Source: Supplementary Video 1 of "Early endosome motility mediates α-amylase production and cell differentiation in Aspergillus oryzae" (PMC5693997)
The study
The authors set up a fluorescent marker for early endosomes, organelles of the endocytic pathway, in this industrially important fungus, and ask what part the behaviour of these organelles plays in protein secretion and cell differentiation.

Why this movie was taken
It is part of the basic description of the marker, in cells with no drug treatment and without deletion of the putative endosome-motor linker gene studied later. The cells express EGFP fused to the N-terminus of AoRab5, the A. oryzae homolog of the small GTPase Rab5, which in other fungi binds preferentially to early endosome membrane. Single panel, one fluorescence channel shown in greyscale: bright signal is EGFP-AoRab5. The long cell is a hypha. Imaged live on a Leica SP8 confocal with a 100x objective; cultures for observation were generally grown from conidia at 30 °C for about 20 h. The printed clock runs from 0 to 9.990 s over 82 frames, about 0.12 s apart. Scale bar 25 µm.

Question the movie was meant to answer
Where is the EGFP-AoRab5 signal in the hypha, and how, if at all, does it change position over several seconds?

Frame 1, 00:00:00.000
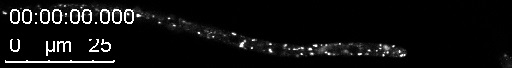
The hypha grows at its tip but is a long tube of multinucleate compartments, so it must move material between a small apical site of secretion and membrane uptake and the cytoplasm far behind it. EGFP-AoRab5 marks part of that traffic. Active, GTP-bound Rab5 is held on early endosome membrane, where it recruits tethering and fusion factors that let endocytic vesicles merge and sort their cargo. In other filamentous fungi, early endosomes run in both directions on microtubules, with kinesin-3 carrying them toward plus ends and dynein toward minus ends (PMC8303533); in *Aspergillus nidulans* the plus ends near the tip face the apex (PMC9802684). The movie tests whether the *A. oryzae* compartments behave this way in an untreated cell.

At the start, AoRab5 sits mainly on many discrete puncta over a weak cytoplasmic haze, as expected for a protein concentrated on small organelles. They occupy the whole visible hypha, roughly 90 µm, and are most crowded in the last 8 µm, where the signal averages about a third more than farther back, though they do not form one apical mass. Many lie near the cell edge, perhaps because cortical microtubule tracks or new endosomes place them there, or because larger organelles such as nuclei and vacuoles fill the core. A brighter body nearly 40 µm behind the tip is probably several endosomes close together or one larger one. A single frame cannot show which puncta are moving.

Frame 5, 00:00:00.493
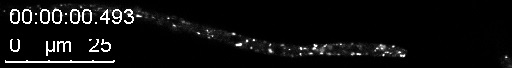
Early endosomes are already in directed motion in both directions, while others hold their place. A row of AoRab5 puncta 22-26 µm behind the tip slides tipward by roughly 1-1.5 µm in half a second (about 2-3 µm/s), opening a sparser stretch behind it. On the opposite edge, a punctum about 19 µm back moves rearward at 3-4 µm/s. Opposite movement within a few micrometres cannot be growth or simple cytoplasmic flow, and these speeds fit microtubule motors, although half a second is too short to show how far the runs go.

The bright body farther back now looks like at least two AoRab5 compartments. It resolves into a large piece that shifts slightly rearward and a small punctum that heads tipward, leaving a gap of nearly 2 µm. This supports the earlier guess of clustered endosomes, though two organelles simply passing each other would look similar to a split.

Several puncta along the cell edge and at the apex barely move; these may be tethered or between runs.

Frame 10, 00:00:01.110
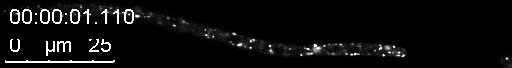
Several early endosomes now make directed runs at once, and two streams converge. The AoRab5 puncta that were sliding tipward 22-25 µm back continue for another 1.5 µm, while on the opposite edge a punctum keeps running rearward for about 2 µm at roughly 3.5 µm/s and passes beneath a hazy patch about 20 µm back. That patch becomes compact and bright as endosomes arrive. They may be meeting there, but overlap or focus could look the same, so fusion is not shown.

About 47 µm behind the apex, another punctum barely moves at first, then advances tipward frame after frame, covering about 1.5 µm in half a second (roughly 3 µm/s) until it stops at the rear of a loose group of small puncta. Those neighbours and the hyphal outline hold their places, so bulk cytoplasmic flow or growth is unlikely to be carrying it. Steady direction and speed suggest motors on microtubules, probably kinesin-3 tipward and dynein rearward if plus ends face the tip, although neither is labelled.

The larger body nearly 40 µm back stays almost in place, so its slight rearward shift was not the start of a run.

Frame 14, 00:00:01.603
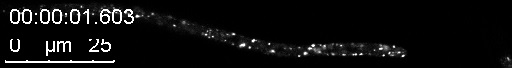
An early endosome now leaves the apex itself. A pair of AoRab5 puncta at the extreme tip separates: one stays, and the other moves steadily rearward by about 1.5 µm at roughly 3 µm/s toward the crowd 4-6 µm back. In other fungi, dynein waiting at microtubule plus ends near the apex picks up endosomes for such return trips (PMC4148197); dynein is not seen here.

The meeting about 20 µm behind the apex does not hold. Its compact patch loosens, puncta come out rearward, and the bright punctum on the edge beside it shifts roughly 1 µm rearward, leaving a dimmer haze. That weakens the idea of fusion there and favours a brief encounter or overlap. The body nearly 40 µm back now edges tipward in small, steady steps at roughly 1.5 µm/s. It is therefore not fixed, as its earlier stillness suggested.

Opposite movements in one cell cannot be growth or uniform cytoplasmic flow; they fit separate motor engagement of each organelle, though the shortest steps could include diffusion. The endosome that ran tipward stays parked at the rear of the loose group about 45 µm back, as if it had lost its motor or been tethered.

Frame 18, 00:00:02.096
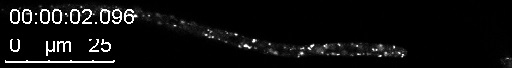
Early endosomes continue steady travel in opposite directions, strengthening the case for directed transport over random jitter. The AoRab5 punctum that left the apex goes on rearward by over 1 µm and joins puncta about 5 µm back. Beside the bend, a small punctum released from the loosening patch runs rearward by about 1.6 µm at more than 3 µm/s. The brighter one on the opposite edge creeps the same way by nearly 1 µm and draws up to a punctum about 24 µm back that holds its place. The body nearly 40 µm back goes on tipward by a similar distance and closes on a small, almost stationary neighbour, so their signals nearly merge. Contact or overlap is enough to explain this; fusion is not shown.

A small punctum that came off the rear of that body runs rearward by about 1.5 µm toward the loose group at 45 µm, so the group can gain members while most of its own stay put. The probable drivers are dynein rearward and kinesin-3 tipward if plus ends face the tip. Two or three puncta at the extreme apex stay, so moving and paused endosomes coexist. The tip does not measurably advance.

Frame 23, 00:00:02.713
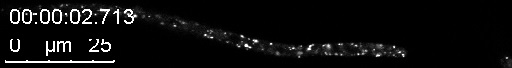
The clearest run of this interval is retrograde and starts near the apex: a pair of early endosomes that sat about 6-7 µm behind the tip moves rearward together through the middle of the hypha, covering nearly 3 µm at about 4 µm/s. Behind it on the edge, the AoRab5 endosome that came from the apex keeps going more slowly with the puncta it joined, now about 6 µm back. The crowded apical region is beginning to thin, probably because endosomes are being carried out of it, presumably by dynein.

Transport also runs the other way. About 39 µm behind the apex, an AoRab5 punctum along the cell edge advances tipward in nearly every frame, covering roughly 1.5 µm (about 2.5 µm/s), which is hard to explain by flow but fits a motor, probably kinesin-3, on a cortical microtubule.

The two earlier bright travellers have largely stopped. The body about 37 µm back makes no net advance, and the bright rearward punctum now sits beside its neighbours about 24 µm back. Stopping at other endosomes could mean tethering, motor release or a crowded track; the movie cannot separate these.

About 18 µm back, diffuse signal sharpens into a brighter spot, perhaps endosomes gathering or one entering focus.

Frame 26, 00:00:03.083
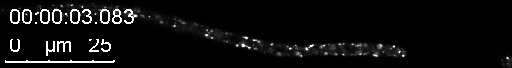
Two early endosomes now pass each other on the same edge of the hypha, about 37-38 µm behind the apex. The brighter AoRab5 punctum that was running tipward goes on by nearly 1 µm, while a dimmer one runs rearward along the same edge by a similar distance; their signals coincide in one frame and the dimmer one re-emerges behind. On the opposite side, the bright body also moves rearward by about 1 µm. All travel at roughly 2-3 µm/s. Opposite movement at the same place rules out simple bulk flow. It fits separate motor-driven runs, probably by kinesin-3 and dynein, perhaps on neighbouring microtubules of one bundle. A collision and exchange of direction is less likely, because the brighter and dimmer signals keep their own headings.

If it is the same organelle throughout, the bright body has reversed after its tipward run and pause, so its earlier stop was not permanent tethering. A change in motor activity could explain this, though exchange among crowded neighbours remains possible.

About 18 µm back, the spot that had sharpened turns diffuse again, favouring transient overlap or focus over lasting fusion. The loose group about 45 µm back and the few puncta left at the extreme apex still hold their places.

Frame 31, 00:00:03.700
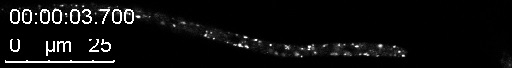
Retrograde runs now separate from the stalling endosomes around them. About 38-40 µm behind the apex, the dim AoRab5 punctum that passed its tipward neighbour continues rearward along the edge in every frame, covering nearly 2 µm at about 3 µm/s. Near the tip, the endosomes that moved back from the apex also carry on along one edge, from about 7 to nearly 10 µm back, so transport out of the apical region is sustained.

Other travellers lose momentum. The bright body creeps rearward by only about half a micrometre, then stalls. The cell-edge punctum that was running tipward advances a little farther and pauses about 37 µm back, perhaps because the motor balance changes. Long and interrupted runs therefore occur side by side.

A group about 22 µm behind the apex comes apart, so the encounter there did not end in lasting fusion of all its members. Its signals stay joined in a short oblique row until about 3.3 s, then within roughly a quarter of a second resolve into separate puncta. This probably reflects endosomes stopped together on or near a shared track and then moving off, although a small change in focus could also separate overlapping signals.

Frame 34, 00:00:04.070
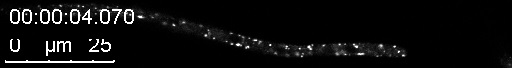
Rearward movement now dominates among the mobile early endosomes, though each group behaves separately. About 37 µm behind the apex, the AoRab5 signal that had paused at the cell edge divides: one punctum sets off rearward by about 1.5 µm at roughly 4 µm/s, and a dimmer one stays. The mover could be the same endosome switching from kinesin-3 to dynein, or a neighbour that was hidden beside it. It follows the first rearward runner, already about 41 µm back, so two endosomes now use the same edge in the same direction. On the opposite side, the bright row that had stalled opens up, part of it shifting rearward while a punctum stays behind. The row therefore probably holds several endosomes rather than one large one.

About 10-11 µm back, the edge group that came from the apical region shifts rearward by about 1 µm and draws into a compact, elongated signal. That could be endosomes queuing on a shared cortical track; fusion is not resolved. The last 8 µm, once the most crowded part, is now no brighter than the rest of the hypha. The loose group about 45 µm back and the extreme-apical puncta still hold their places, so this is not the whole cytoplasm moving back.

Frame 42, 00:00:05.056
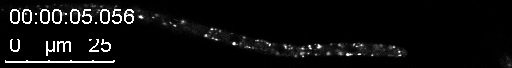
Rearward runs by early endosomes are now long and clear, the strongest evidence so far for sustained retrograde transport. Two AoRab5 puncta follow each other rearward along one edge, one covering nearly 4 µm and the second about 5 µm at 3.5-5 µm/s, until both reach the side of the loose group about 45 µm back. There they meet an endosome coming tipward along the same edge from about 48 µm, so traffic on that edge is two-way.

The edge group about 10 µm behind the apex moves further back by roughly 2.5 µm, and its compact signal opens into a short row on the way. It was therefore probably several endosomes sharing a track rather than one fused body. Along the same edge, a smaller punctum leaves the apical region, running from about 3.5 to nearly 8 µm back at about 4 µm/s. Far back, another runs tipward from about 60 to 55 µm at a similar speed. The bright body nearly 40 µm back creeps rearward by about 1 µm.

A bright body about 60 µm back keeps its place and the apex does not advance, so drift of the whole cell is not responsible. Dynein is the likely rearward motor if plus ends face the tip. Any link to cargo retrieval from the apex is a guess.

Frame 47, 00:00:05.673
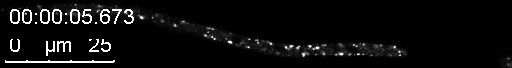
Another early endosome leaves the extreme apex. The AoRab5 signal on one side of the tip elongates and parts: one punctum stays within 2 µm of the apex, and the other moves rearward by about 2 µm at roughly 3 µm/s. The apex therefore releases endosomes one at a time, probably as each engages dynein, while its other puncta wait.

Farther back, retrograde transport continues. The edge group about 14 µm behind the apex opens into a longer row, its leading signal advancing by roughly 2 µm while other puncta lag, and the punctum that ran from the apical region catches up behind it. Endosomes that had bunched together therefore travel independently, which supports the view that they shared a track and were not fused. The two runners that reached the loose group about 45 µm back do not stop for good, but creep past its edge as one elongated signal.

About 40 µm back, the bright body creeps rearward by over half a micrometre, a slow pace that fits a larger or crowded cargo, or many runs broken by pauses too brief to resolve. Nearly opposite the bend, a punctum arriving tipward merges with edge puncta about 24 µm back into one brighter spot; earlier clusters came apart, so this too may be a brief encounter. The bright body about 60 µm back holds its place.

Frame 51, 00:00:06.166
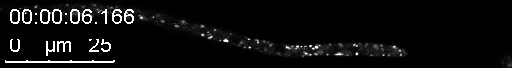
The retrograde runners now come out behind the loose group about 45 µm back, which they pass without staying. Their AoRab5 signal moves rearward in every frame, covering roughly 1.4 µm (nearly 3 µm/s), while the endosome that met them heads on tipward and the group's own members shift by only about half a micrometre. The group is therefore a place where some endosomes linger while through traffic passes along its edge, though crowding leaves the identities across the meeting inferred.

Near the apex, the endosome that left the tip continues rearward from about 3 to 5 µm back at about 3 µm/s, while the extreme-apical puncta behind it stay.

The bright body about 41 µm back speeds up, moving about 1 µm rearward at roughly 2 µm/s. Its earlier creep therefore need not reflect a permanently slow cargo. The leading edge signal about 15 µm back slows, so pace changes within runs.

Near the bend, puncta spread tipward from about 27 µm back into a beaded row along one edge, suggesting a shared cortical microtubule, though no track is labelled. On the opposite edge, the bright spot loosens, again favouring a brief encounter over fusion. The body about 60 µm back stays put.

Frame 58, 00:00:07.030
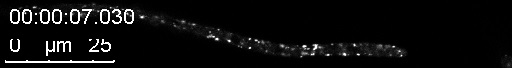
Bidirectional transport is again plain, and the bright body about 41 µm behind the apex proves to be composite. It first slows, then resolves into two AoRab5 puncta that separate in opposite directions over the last 0.4 s, each at roughly 2 µm/s, leaving a gap of nearly 3 µm. Its changes of speed and direction may therefore partly reflect members joining and leaving, rather than one organelle switching motors. Opposing kinesin-3 and dynein activity could explain the parting, although fission is also possible.

Along the opposite edge, the runners that passed the loose group continue rearward for another 2 µm at about 2.4 µm/s. If identities held through the group, this traffic has come from about 37 µm to 50 µm back in nearly 4 s, a far longer run than the short steps seen elsewhere. Group members themselves shift tipward by about 1 µm.

The endosome that left the apex runs steadily along one edge from about 5 to 8 µm back. Near the bend, the beaded row breaks into clumps, the rearmost moving back by about 1 µm. The edge group 15 µm back also spreads, with one signal moving rearward by about 2 µm. The remaining apical puncta and the body 60 µm back hold their places.

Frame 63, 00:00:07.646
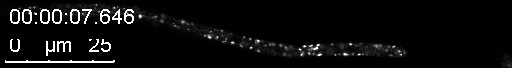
The two early endosomes that parted about 41 µm behind the apex keep going their separate ways, which strengthens the view that they carry separate motors rather than having been jostled apart. The rearward, brighter AoRab5 signal shifts in every frame, covering about 1.7 µm (nearly 3 µm/s) and entering the loose group 45 µm back, probably drawn by dynein. Its partner creeps tipward by just under 1 µm at about 1.4 µm/s, plausibly with kinesin-3. Fission as their origin remains possible.

Nearer the tip, a punctum on the cell edge runs rearward from about 18 to 20 µm back at roughly 3-4 µm/s and slows beside other puncta. About 14 µm back on the same edge, a single spot opens into a short row while a neighbour about 3 µm tipward stays still, so endosomes along one edge can move or pause independently.

The apex and the body 60 µm back still hold their places.

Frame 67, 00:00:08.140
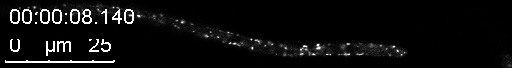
Early endosomes pass one another and pass parked ones without being caught. On the edge about 20 µm behind the apex, the AoRab5 punctum that had run rearward slows to a stop near 21 µm, while one travelling tipward clears it and moves on from about 20 to 18 µm back. Farther back, the rearward runners pass a stationary bright punctum 52 µm behind the apex and begin to emerge beyond it. Such crossings suggest more than one track along each edge.

The brighter endosome that was running rearward slows after entering the loose group about 45 µm back, shifting by under 1 µm. That could mean crowding, tethering to neighbours or loss of dynein engagement; earlier stops here were temporary. Near the bend, the crowded row about 20-24 µm back thins in the middle, leaving two clumps roughly 3 µm apart, further evidence of a transient gathering rather than a fused compartment.

Closer to the tip, a hazy patch about 7 µm back shifts rearward by roughly 1 µm and dims. It may be endosomes leaving the subapical region, though focus could contribute. One of the three puncta long parked within 3 µm of the apex just starts to shift rearward; the others stay put, as does the body 60 µm back apart from a rearward creep of under half a micrometre.

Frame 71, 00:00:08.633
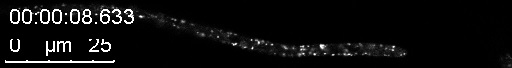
A third clear departure from the extreme apex is under way. The AoRab5 punctum that had sat less than 2 µm behind the tip since the start now moves rearward in every frame, to about 3 µm back at roughly 2 µm/s, drawing level with and then clearing another punctum that does not move. Its long wait was therefore a pause, not permanent anchoring; dynein engagement is the probable release step.

Slow, directed transport also continues both ways. About 20 µm back, the brightest body creeps tipward in each successive frame, covering nearly 1 µm at about 1.7 µm/s, while its paired spots draw into one compact signal. Probably two or more early endosomes are travelling together; fusion is possible, but earlier clusters came apart again. The rearward runners, having passed the stationary punctum at 52 µm, resolve into two separate puncta that keep going to about 54 µm. They had therefore travelled together without fusing.

About 46 µm back, the endosome that had slowed moves on rearward by about 1 µm and becomes hazier, so its stop was again brief, although its dimming may mean it is leaving focus. The body 60 µm back shifts tipward by about half a micrometre, undoing its earlier creep, so it wanders locally rather than running. The tip does not advance.

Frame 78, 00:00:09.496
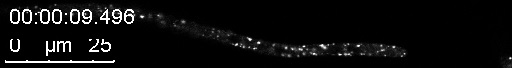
Retrograde transport picks up again at two places. Near the tip, the bright AoRab5 punctum that left the extreme apex keeps running rearward in every frame, from about 3 to 5.6 µm back at nearly 3 µm/s, while the apical puncta it left behind stay put. About 34 µm back, another bright punctum moves rearward by roughly 2.4 µm in 0.75 s (about 3 µm/s), while a second stays about where the runner began. Only some endosomes are therefore engaged in transport, probably by dynein if plus ends face the tip; whether the two were ever joined is unclear.

A dimmer endosome comes the other way along the same edge, running tipward from about 40 to 37 µm at over 3 µm/s until it meets the rearward runner. Two-way traffic on one edge again excludes flow and suggests closely spaced tracks.

The bright body 19-20 µm back stops its tipward creep and holds its place, again a run ending in a pause. On the edge about 14 µm back, puncta first tighten and then open into a short row, once more favouring temporary gathering over fusion. The endosome about 47 µm back creeps rearward and fades into haze, consistent with leaving focus, while a small one passes it tipward. The apex and the body 60 µm back do not advance.

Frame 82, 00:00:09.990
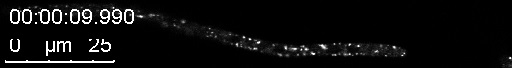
Retrograde transport continues to the end of the movie. The AoRab5 punctum that left the extreme apex moves on from about 5.5 to nearly 7 µm behind the tip (roughly 2.5-3 µm/s), making about 5 µm without a clear stop since it set out. Two puncta still wait at the apex, but endosomes plainly leave even this region.

The runner about 36 µm back goes on rearward by about 1.3 µm at similar speed, but its signal opens as it crosses the endosome coming tipward: a dim punctum appears on the tipward side, and another is left in between. At least two endosomes had probably travelled together, with the oncoming one passing through, although fission is possible. Their neighbour 34 µm back still does not move.

The body 19 µm back also holds its place, and the tip has not measurably advanced.

Over ten seconds, AoRab5 endosomes occupy the whole visible hypha and run in both directions. Many runs are short and broken by pauses, but some extend over 5 to perhaps 20 µm. That fits microtubule motors, probably dynein and kinesin-3, but neither motors nor tracks were tested here, and cargo and function remain unseen.

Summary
A hypha grows at its tip but extends far behind it, so its organelles need long-distance transport. Here EGFP-AoRab5 marks early endosomes as many discrete puncta over a weak cytoplasmic haze. They occupy the whole visible hypha, and many lie along the cell edge. At the start they are most crowded in the last 8 µm. From the first second, endosomes ran both ways at roughly 2-4 µm/s. Near 3 s, two passed each other on the same edge about 37 µm back. One rearward stream then covered perhaps 18-20 µm in about 6 s, from 37 to 56 µm behind the tip, going past parked endosomes; a tipward run covered about 13 µm. Endosomes left the extreme apex one at a time (about 1, 5 and 8 s), and a fourth rearward run started within about 2.5 µm of it at 3.7 s. The apical crowd thinned to the level of the rest of the hypha by about 4 s, when rearward movement was strongest. Other runs were short, and gatherings mostly came apart. The apex did not measurably advance. Kinesin-3 and dynein on microtubules are the probable drivers, as in other fungi (PMC8303533), but neither is tested in this movie.

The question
The movie answers this clearly. AoRab5 lies on puncta throughout the visible hypha, with an early excess near the apex that fades (0.000-4.070 s). Over several seconds, many puncta move in either direction at roughly 2-4 µm/s, some for more than 10 µm, while others stay parked throughout, for example at about 3, 34, 52 and 54 µm back. The best evidence is the same-edge passing at 2.7-3.1 s, the long rearward runs at 3.1-9 s, the parting at 6.6-7.6 s, and the apical departures. Opposite movement excludes bulk flow as the sole cause. In the paper's companion movies, such runs persist with solvent alone but are largely lost with nocodazole or without the linker AoHok1, where AoRab5 piles up at the tip; this supports motor transport on microtubules. Crowding and focus changes make identities uncertain where endosomes meet, so exact run lengths, the mobile fraction and motor identity remain open.

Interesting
1. Bright bodies often resolve into several puncta (for example at 3.3 and 6.6-7.0 s), and two runners that looked like one body separated again near 8.5 s. Endosomes may gather briefly at crowded or shared track sites, though fission is possible. Confidence is moderate. Two-colour photoconversion of AoRab5 compartments, with fast volumetric imaging, could separate meeting, fusion and fission.

2. The extreme apex holds endosomes and releases them singly: one punctum waited for about 8 s, then ran about 5 µm rearward, while its neighbours stayed. The apex may be a place where endosomes wait for dynein, as proposed in *Ustilago* (PMC4148197). Confidence is high for the departures and low to moderate for the cause. Labelled dynein, apical photobleaching and an FM4-64 pulse would measure loading and turnover.

3. Rearward traffic outweighed tipward traffic in the middle of the movie as the apical crowd thinned. This could be a wave of return trips after endosomes had gathered at the tip, or chance and focus in one cell. Confidence is moderate for the bias and low for a wave. Longer movies of many hyphae, counting crossings both ways, would test it.

